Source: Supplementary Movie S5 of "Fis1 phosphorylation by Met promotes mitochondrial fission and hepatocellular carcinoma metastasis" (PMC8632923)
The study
The authors work with cultured human liver cancer cells (Huh7) and other lines, and ask whether the receptor tyrosine kinase Met and the outer mitochondrial membrane protein Fis1 have a part in mitochondrial dynamics and cell movement.

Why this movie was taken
It is one of four matching live recordings of Huh7 cells in which Fis1 was knocked out and which then received empty vector, wild-type Fis1, or Fis1 with tyrosine 38 changed to glutamate or to phenylalanine. This one is the wild-type Fis1 condition. It is a single greyscale panel; the signal is a fluorescent mitochondrial label (the methods describe mCherry targeted to mitochondria for Huh7 live imaging, but the label is not stated for this movie). The methods give one image every 15 s, 200 times, with 7 slices over 3 µm; this file has 120 frames, so its real timing is unsure. No clock or scale bar is visible in the frames supplied.

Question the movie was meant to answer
What do the mitochondria look like in these cells, and do they divide, and how often, over time?

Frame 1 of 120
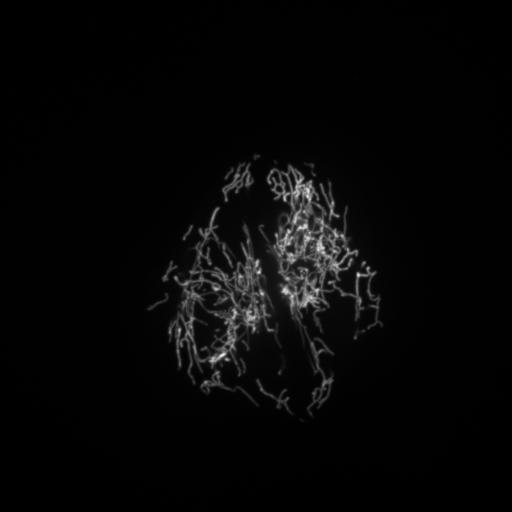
Mitochondria in these Huh7 cells form a network that is continually reshaped by fission and fusion. Other work shows that mitofusins and OPA1 join the outer and inner membranes, while Drp1, recruited by outer-membrane receptors and often helped by ER and actin, constricts and cuts tubules. Microtubule motors spread the products through the cytoplasm. Fis1 is anchored in the outer membrane; in mammals its role is debated, as Mff and MiD49/51 are the main Drp1 receptors and Fis1 may also restrain fusion. Here wild-type Fis1 is put back into knockout cells with tyrosine 38 intact, so a kinase, presumably Met, could still modify it. The glutamate and phenylalanine versions probably test a phosphate-like and an unphosphorylatable residue.

At the start, the network is mostly tubular, so fusion has evidently kept pace with fission. Long, partly branched tubules run in roughly parallel bundles, probably along microtubules, and tangle densely in two central masses, where overlap in depth could pass for connection. The dark strip between them may be a cell border or an unlabelled nucleus. Sparse tubules and a few short, separate pieces lie at the periphery, where divisions will be easiest to follow. Those pieces could be past fission products or out-of-plane tubules; one frame gives no division rate.

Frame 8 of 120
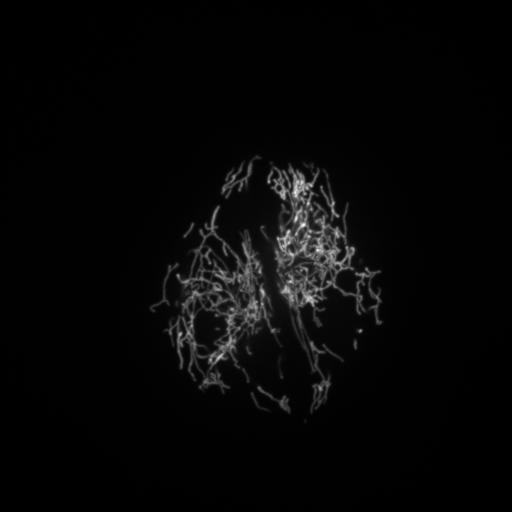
Fission and fusion are both remodelling these mitochondria, so the network stays largely tubular while its connections change. At the right periphery, the outer tubule loses its beaded lower end by frame 2, and by frame 4 that end has become two short fragments, which stay isolated to frame 8, the best candidate for division so far. Below the left mass, a tubule has lost its apparent continuity with a small tangle, and a side branch in the lower right has come away from its parent. Drp1-driven scission could produce such breaks; tubules pulled out of focus could mimic them.

Opposing this, two separate pieces at the left edge became one long, bent tubule by frame 5 and remained joined through frame 8. That probably reflects motor-driven contact followed by fusion, although overlap without membrane merger is possible. Wild-type Fis1 therefore has not, so far, tipped these mitochondria into general fragmentation. The dense masses also reorganise, but individual divisions cannot be resolved there.

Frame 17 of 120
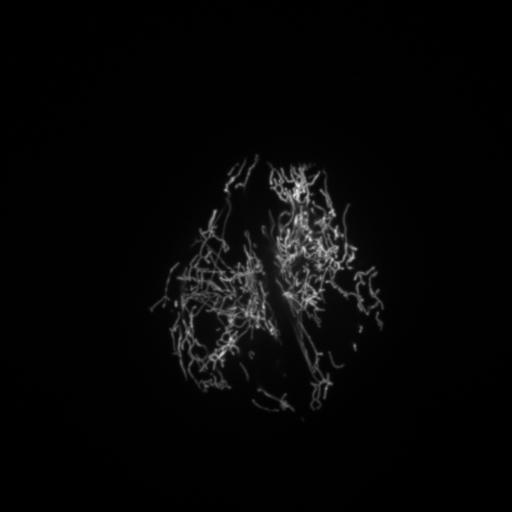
Fission, fusion and tubule transport continue together, and the right-hand network shows the largest rearrangement. From about frame 11, mitochondria clear from the centre of that mass, leaving a gap bordered by shorter, less interlaced tubules. Scission may contribute, but cytoskeletal pulling or movement out of focus could also open it.

The clearest new division candidate is at the right periphery, where the lower end of a long tubule is now a separate piece. Below the left mass, a rod has likewise separated from its chain. The two earlier fragments remain isolated, which supports a real break.

In the opposite direction, a thin tubule appears between the upper-left cluster and the left mass by frame 13 and spans most of the gap by frame 17. This probably reflects kinesin-driven tubulation, known from other cells, though focus may contribute. The joined left-edge tubule persists, favouring fusion. With wild-type Fis1, division still appears local, without collapse of the network.

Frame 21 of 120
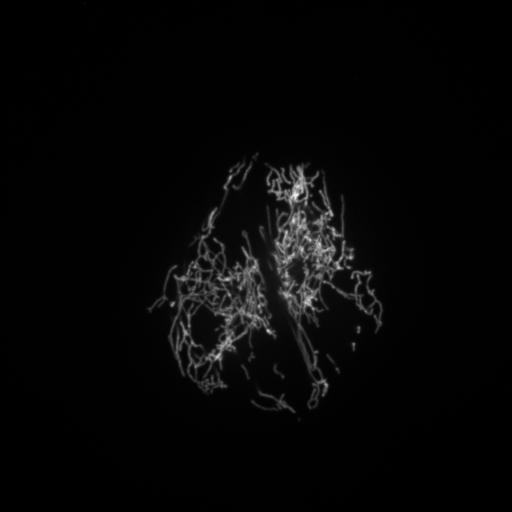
Fission and fusion partners are exchanging quickly in the peripheral mitochondria, and some connections last only a few frames. The thin tubule bridging the upper-left cluster and the left mass is interrupted midway by frame 18. Its lower part draws back into the mass, while the upper stub lengthens again and by frame 21 appears to meet the neighbouring bright rod. Scission, retraction and motor-driven regrowth would explain this sequence, although contact is not proof of fusion.

At the right periphery, the outer tubule grows down and meets the lower piece I called a division candidate again by about frame 19, while the inner tubule's tip touches that piece for about two frames and withdraws. Both ends had been sharp on either side of a clear gap, so quick fission and refusion is likelier than a dip out of focus. The two tubules there now appear joined as a loop, which probably reflects fusion.

The two small fragments remain separate. The curved piece below the central strip had hung beneath the left mass's descending tubule, faded at about frame 17 and brightens again here, so it probably left and re-entered the imaged depth. With wild-type Fis1, the network remains tubular.

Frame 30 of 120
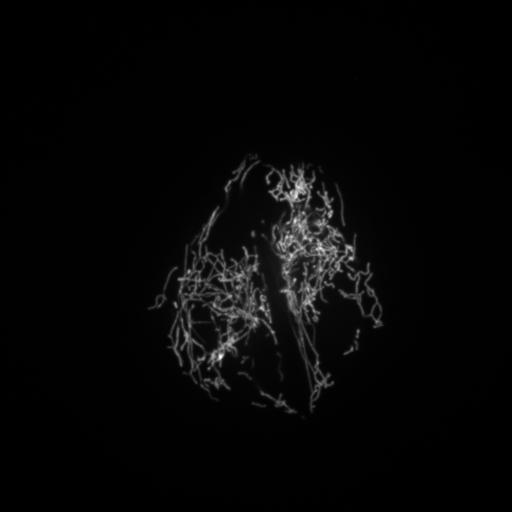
Fission now leaves at least one separation that lasts, while other junctions hold. The slender connection between the right mass and the outer loop breaks by about frame 23; a short curled piece remains beside the mass, and the gap persists to frame 30. Drp1-driven scission fits better than a brief focus change, although tension or a lasting shift in depth is possible.

Between the masses, the upward tubules shorten; the tip of one swells at frame 27, and a compact, round body sits beyond it by frame 28. Tip fission with retraction is plausible, but the separation itself is not resolved.

At the right periphery, the lower of the two fragments becomes a round bead and a fainter piece by frame 25, another possible division. A rod from the lower right compacts, approaches them and is gone by frame 28, just as the bead elongates; it may have joined the bead or left focus. The left-edge tubule stays joined. The upper-left tubule also keeps its contact with the bright rod, dimming near frame 30 without a clear gap, which favours fusion over passing touch. With wild-type Fis1, the network remains mostly tubular.

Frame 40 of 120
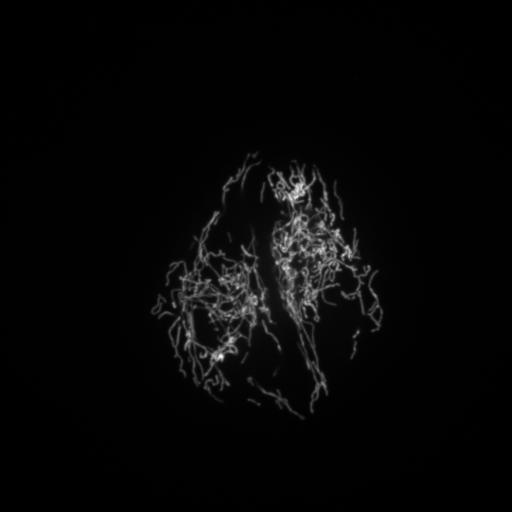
Fission and fusion are both still cutting and rejoining these mitochondria, and several junctions have reversed state. The left-edge tubule, joined since about frame 5, separates near its terminal loop at frame 31; the gap persists to frame 40, so scission is more likely than brief defocus. The outer loop beside the right mass also opens at its top, leaving the outer tubule with a free end.

Conversely, a second tubule from the right mass meets the top of that loop's inner arm by about frame 32 and stays joined, so fusion is likely. It does not bridge the earlier break, which lasts: the curled piece straightens into a rod that stops short of the arm's free hook. Among the small fragments, the bead and the fainter piece that parted near frame 25 form one elongated piece by about frame 37, suggesting that siblings refused, though end-to-end contact remains possible.

The compact body above the left mass dims, and by about frame 34 a thin tubule reaches up to it, so that separation was probably reversed as well. Mitochondria partly refill the right-hand gap, suggesting reversible redistribution. With wild-type Fis1, local divisions are still offset by rejoining, and the network stays tubular.

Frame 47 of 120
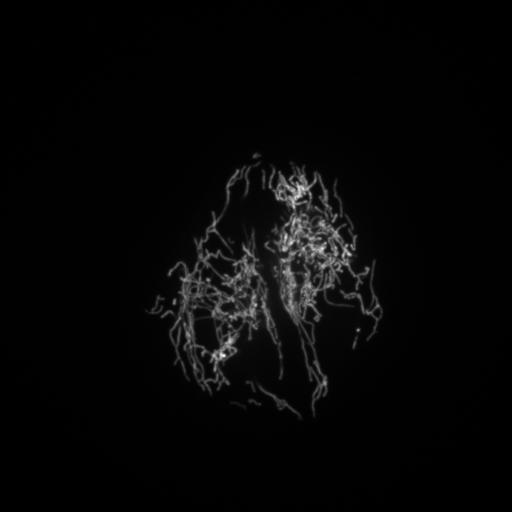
Mitochondria are extending and rejoining across several gaps, while another connection is probably cut. By frame 45, the tubule descending from the left mass becomes continuous with a small piece that had lain beyond its tip. Motor-driven extension followed by end-to-end fusion is likely, although only contact is certain. The upper-left cluster stays linked to the rod above the left mass, and from about frame 43 a new branch grows from that junction toward the mass, crossing most of the gap by frame 45. A link that has lasted more than twenty frames and sprouts a branch is more likely fused than merely touching.

Conversely, the slender link beside the right mass has parted from the inner arm by frame 47. The arm's lower end, free near frame 40, reaches the outer tubule again by about frame 43, suggesting partner exchange, though the upper break is too recent to call lasting. The terminal loop at the left edge opens, and the upper of the two right-hand fragments is now compact and round.

The right-hand gap reopens, supporting reversible redistribution. With wild-type Fis1, rejoining still preserves a mostly tubular network.

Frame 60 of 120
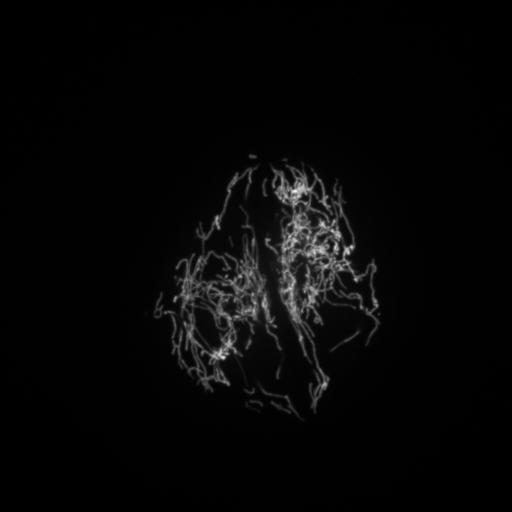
Fission and fusion are both remaking peripheral connections, and the left mass's descending tubule shows the clearest turnover. It loses its distal piece by frame 49 and breaks again higher up by frame 51. The freed middle piece regains the distal piece by about frame 53, bends into a hook and by frame 60 appears rejoined to the parent. Repeated scission, then motor-driven contact and fusion, would fit, although the distal join is faint enough for depth to matter.

The branch that linked the upper-left junction to the left mass breaks at frame 55, and its ends draw back into a swollen knob and a stub, so scission under tension is likely. At the right periphery, the outer tubule meets the branch from the right mass by frame 53 and the arch persists to frame 60, making stable fusion likely. The small round fragment and its neighbouring rod give way by frame 56 to one long tubule. It is too long to be those two pieces alone, so another tubule probably joined them or came into focus.

Slender tubules also reach upward between the masses from about frame 48, probably pulled along microtubules. With wild-type Fis1, divisions recur but rejoining keeps the network tubular.

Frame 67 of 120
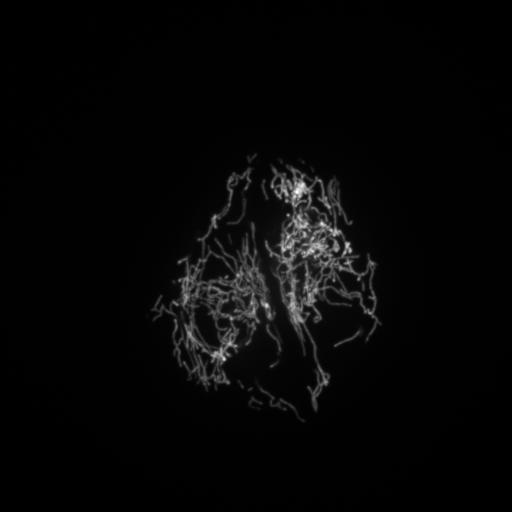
Fission releases the end of one tubule while other mitochondria gain partners, so the network is being rewired rather than fragmented. The slender tubule that had extended up between the masses loses its distal part by about frame 61. The freed piece swings toward the upper-left cluster, touches it at about frame 64, then bends away into a separate curved tubule by frame 67, so the contact did not become a lasting fusion. Scission followed by microtubule-based transport fits this.

At the upper right, a long tubule parts from the bright knot at the right mass's edge by about frame 63 and shortens. The gap lasts, so scission with retraction is likely, although a depth shift is possible.

Conversely, tubules from the right mass reach the free hook of the right-peripheral inner arm by about frame 64 and stay joined, probably closing the break that had been open since about frame 23. The left mass's descending tubule again drops its distal piece at frame 61 and only touches it at frame 67, so a new fusion there is unproven. The right peripheral arch persists, supporting stable fusion. With wild-type Fis1, most mitochondria remain tubular.

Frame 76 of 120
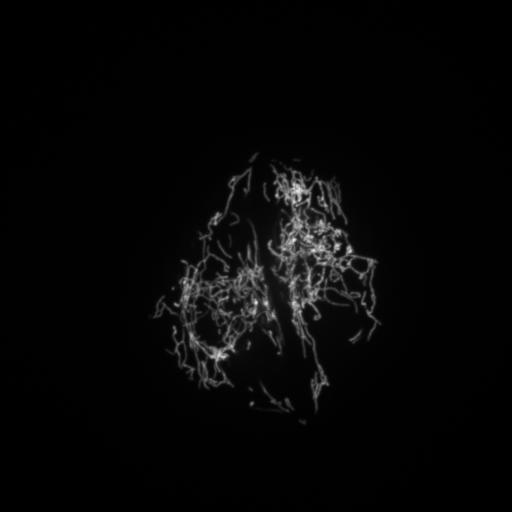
Fission now produces several separations among the peripheral mitochondria, while new contacts keep the rest connected. Below the two masses, the lower-right tubule parts from its distal end by about frame 71, and the small piece stays isolated to frame 76, favouring scission. At the right periphery, the inner tubule parts from the foot of the outer tubule by about frame 74, and a short bent piece lies free between them by frame 76. The long rod nearby shortens and by frame 71 becomes two limbs lying side by side; a faint second limb was already beside its upper end from frame 68, so folding into a hairpin fits better than division.

The descending tubule's distal hook is lost by frame 69, leaving briefly a compact body, so that contact did not last.

Conversely, a tubule from the right mass reaches the top of the outer tubule by frame 69 and remains there, making fusion likely, and the older right arch still holds. With wild-type Fis1, local divisions are more evident, yet most mitochondria remain tubular.

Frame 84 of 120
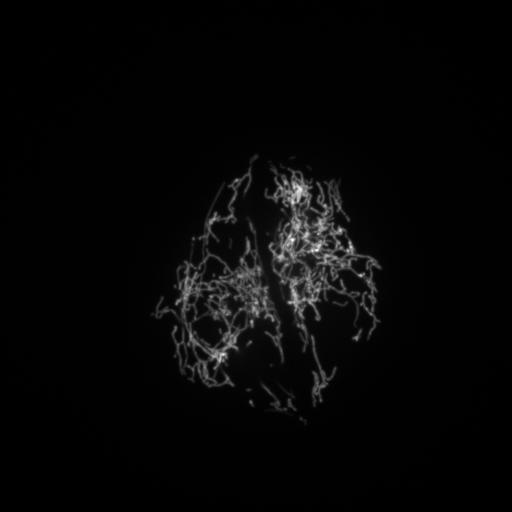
Fission now cuts a major trunk while motors draw out new tubules elsewhere, so turnover continues without general fragmentation. The long tubule descending from the right mass is continuous to about frame 80, then parts; by frame 83 its distal part, with the branched lower cluster, is separate and the gap holds at frame 84. Drp1-driven scission is likely, though tension or a depth shift could contribute. That freed cluster sends out a side branch from frame 80, showing that a detached mitochondrion still moves and reshapes.

At the right periphery, the arch that had held since about frame 53 opens at frame 79, and by frame 80 its branch from the right mass meets the outer tubule lower down, a rapid change of attachment. Below the right mass, a long curved tubule leaves a short isolated piece by frame 83, another division candidate.

Conversely, the upper-left tubule bends and meets the neighbouring curved piece by about frame 79, probably fusing, and stays linked to the cluster below. A thin tubule shoots upward from that cluster by frame 83, fitting rapid kinesin-driven tubulation, although entry into focus is possible. Mitochondria again clear a rounded space within the right mass from frame 80. With wild-type Fis1, most mitochondria remain tubular.

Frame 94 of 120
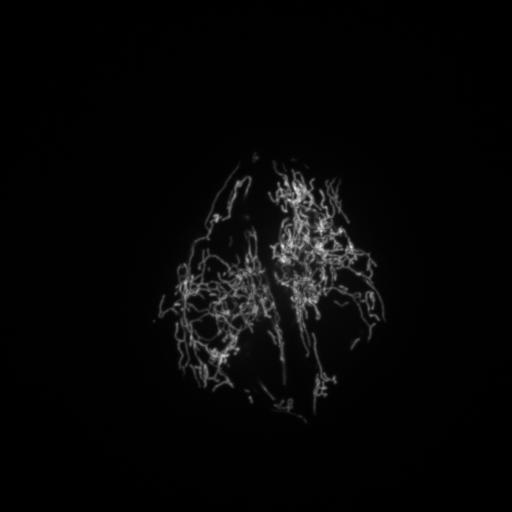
Fission, motor-driven extension and partner exchange are all active, and several earlier breaks now look lasting. The retained right-mass trunk grows down past the top of its severed distal tubule, and the two lie side by side without joining by frame 94. A brief focus change is therefore less likely than scission. The short piece below the right mass also stays isolated.

At the right periphery, the outer chain gives up its lower end, and by about frame 91 that end is continuous with the neighbouring inner tubule, so fission followed by fusion is likely. The upper-left cluster similarly loses its link to the left mass's arch and joins a tubule along the left side. Its uppermost tip separates by frame 89, though blurring leaves defocus possible.

The left mass's descending tubule shoots out a thin extension by frame 86 that persists, probably pulled along microtubules. Upward tubules between the masses lengthen by frame 87, then withdraw by frame 92. With wild-type Fis1, most mitochondria remain tubular.

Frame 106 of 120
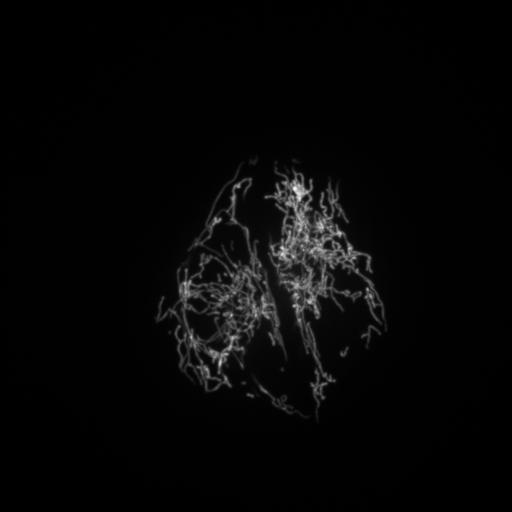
Fission, motor-driven extension and rejoining continue to swap partners in this network. The tubule rising between the masses shoots upward by frame 98, shortens by frame 100, then by frame 106 appears continuous with the foot of the upper-left rod. Repeated kinesin-driven probing followed by end-to-end fusion would fit, but this contact is too new to call fusion.

At the right periphery, the inner tubule breaks at frame 95 near its hook, not at its recent join, so the freed lower end carries off a length of inner tubule as a side arm and stays separate. Such an exchange of material makes true fusion followed by fission elsewhere the likeliest reading. The upper-left cluster parts from the left-side tubule by frame 96, is faintly bridged again at about frames 102 to 104, and is apart at frame 106.

Below the right mass, a branch growing from the mass meets the short isolated piece by frame 101, and the two straighten into one branch by frame 105, so that separation was probably reversed. The retained trunk also runs onto the side of its severed distal tubule from about frame 98, by fusion or close overlap. The left mass's long downward extension withdraws by frame 98. With wild-type Fis1, most mitochondria remain tubular.

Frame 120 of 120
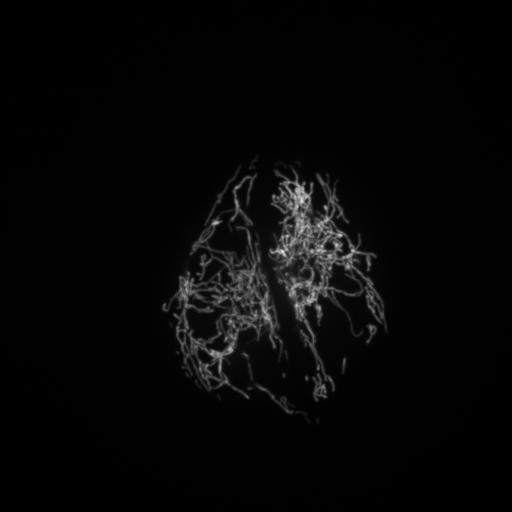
Fission and fusion keep the network tubular to the end of the recording, while motor-driven extension still reaches across its gaps. The contact between the tubule rising between the masses and the upper-left rod is gone by frame 108, and the freed tip curls into a hook. It was therefore at most a very brief fusion, or just contact. The rod's foot forks by frame 116, through branching or a newly arrived tubule, and from frame 118 a thin tubule arcs between the fork and the upper-left cluster, though it may only cross the rod.

Below the right mass, the straight branch keeps lengthening, its leading part thinning from about frame 112, and curves to touch the freed peripheral piece at frame 119 before a small gap shows again at frame 120. It is probably drawn along a microtubule; fusion is not shown. That piece has meanwhile folded compactly. A neighbouring beaded tubule unfolds by frame 117 into a smooth loop back to the mass, suggesting fusion. The severed lower-right cluster contracts, and a tubule within the right mass curls around a small clear space.

With wild-type Fis1, local divisions recur throughout, many soon followed by rejoining, without net fragmentation. Uncertain timing and dense overlap prevent a reliable division rate, and this condition alone cannot isolate Fis1's effect.

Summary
Mitochondria in these knockout Huh7 cells given wild-type Fis1 keep a tubular network by balancing division, rejoining and transport. In other cells, Drp1 cuts tubules, mitofusins and OPA1 fuse them, and microtubule motors such as KIF5B draw out thin tubules (PMC7478960); none of these proteins is visible here.

Tubules dominate at frame 1. A right-peripheral tubule loses its beaded end at frame 2, and this becomes two fragments by frame 4. Two left-edge pieces join by frame 5 and part at frame 31. An upper-left link forms by about frame 21 and lasts to at least frame 54. The right peripheral arch forms by frame 53 and opens at frame 79, its branch re-attaching lower down by frame 80. The right mass's trunk parts by about frame 83; from about frame 98 the retained end lies on its severed part again, fused or overlapping. A branch joins a freed piece by frame 101 and then lengthens to the end. The network ends tubular, without net fragmentation.

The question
The movie answers partly. Morphology is clear: long, often branched tubules predominate throughout. Thresholding gives 22 to 33 separate objects in sampled frames (27 at the start, 26 at the end), and pieces shorter than 15 pixels hold only 2 to 5% of the length, with no trend. The mitochondria very probably divide, recurrently and locally. About a dozen well-resolved peripheral separations occur (near frames 2, 24, 31, 47, 55, 61, 63, 71, 74, 82, 83 and 95), roughly one per ten frames. This is only a rough minimum: dense regions hide events, focus or tension can mimic breaks, and the frame interval is uncertain. Many separations are followed by renewed contact; paired fission and fusion events are common in HeLa cells and fibroblasts (PMC3359327). In the matching recordings, short pieces hold about 2 to 5% of the length with empty vector, 5 to 11% with glutamate and 10 to 11% with phenylalanine. These are single fields of differing scale, brightness and focus, so Fis1's effect cannot be judged from them.

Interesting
First, the right-peripheral inner tubule meets a neighbour's freed end at about frame 91, then breaks elsewhere at frame 95, so the freed piece leaves with a length of the inner tubule. I am fairly confident of this partner exchange, less that matrix and membranes mixed. Two-colour photoconversion of one partner would test it.

Second, a clear space within the right mass opens and partly refills (clear at frame 21, partly refilled at 40, rounded again at 84), whereas the left mass's lower void persists. The changing space may reflect cytoskeletal pulling or a moving organelle; the stable void could be a nucleus. The spaces are clear, their identities unknown. Nuclear, lysosomal and actin labels with full-depth imaging would test this.

Third, some contacts last only a few frames (45–48, 106–107), while the upper-left link lasts over thirty and the arch over twenty. Some may be transient fusions or mere touching. I am confident that contact durations differ, but not that contents mix. Photoactivatable matrix GFP, compared across the Fis1 variants, would distinguish these.

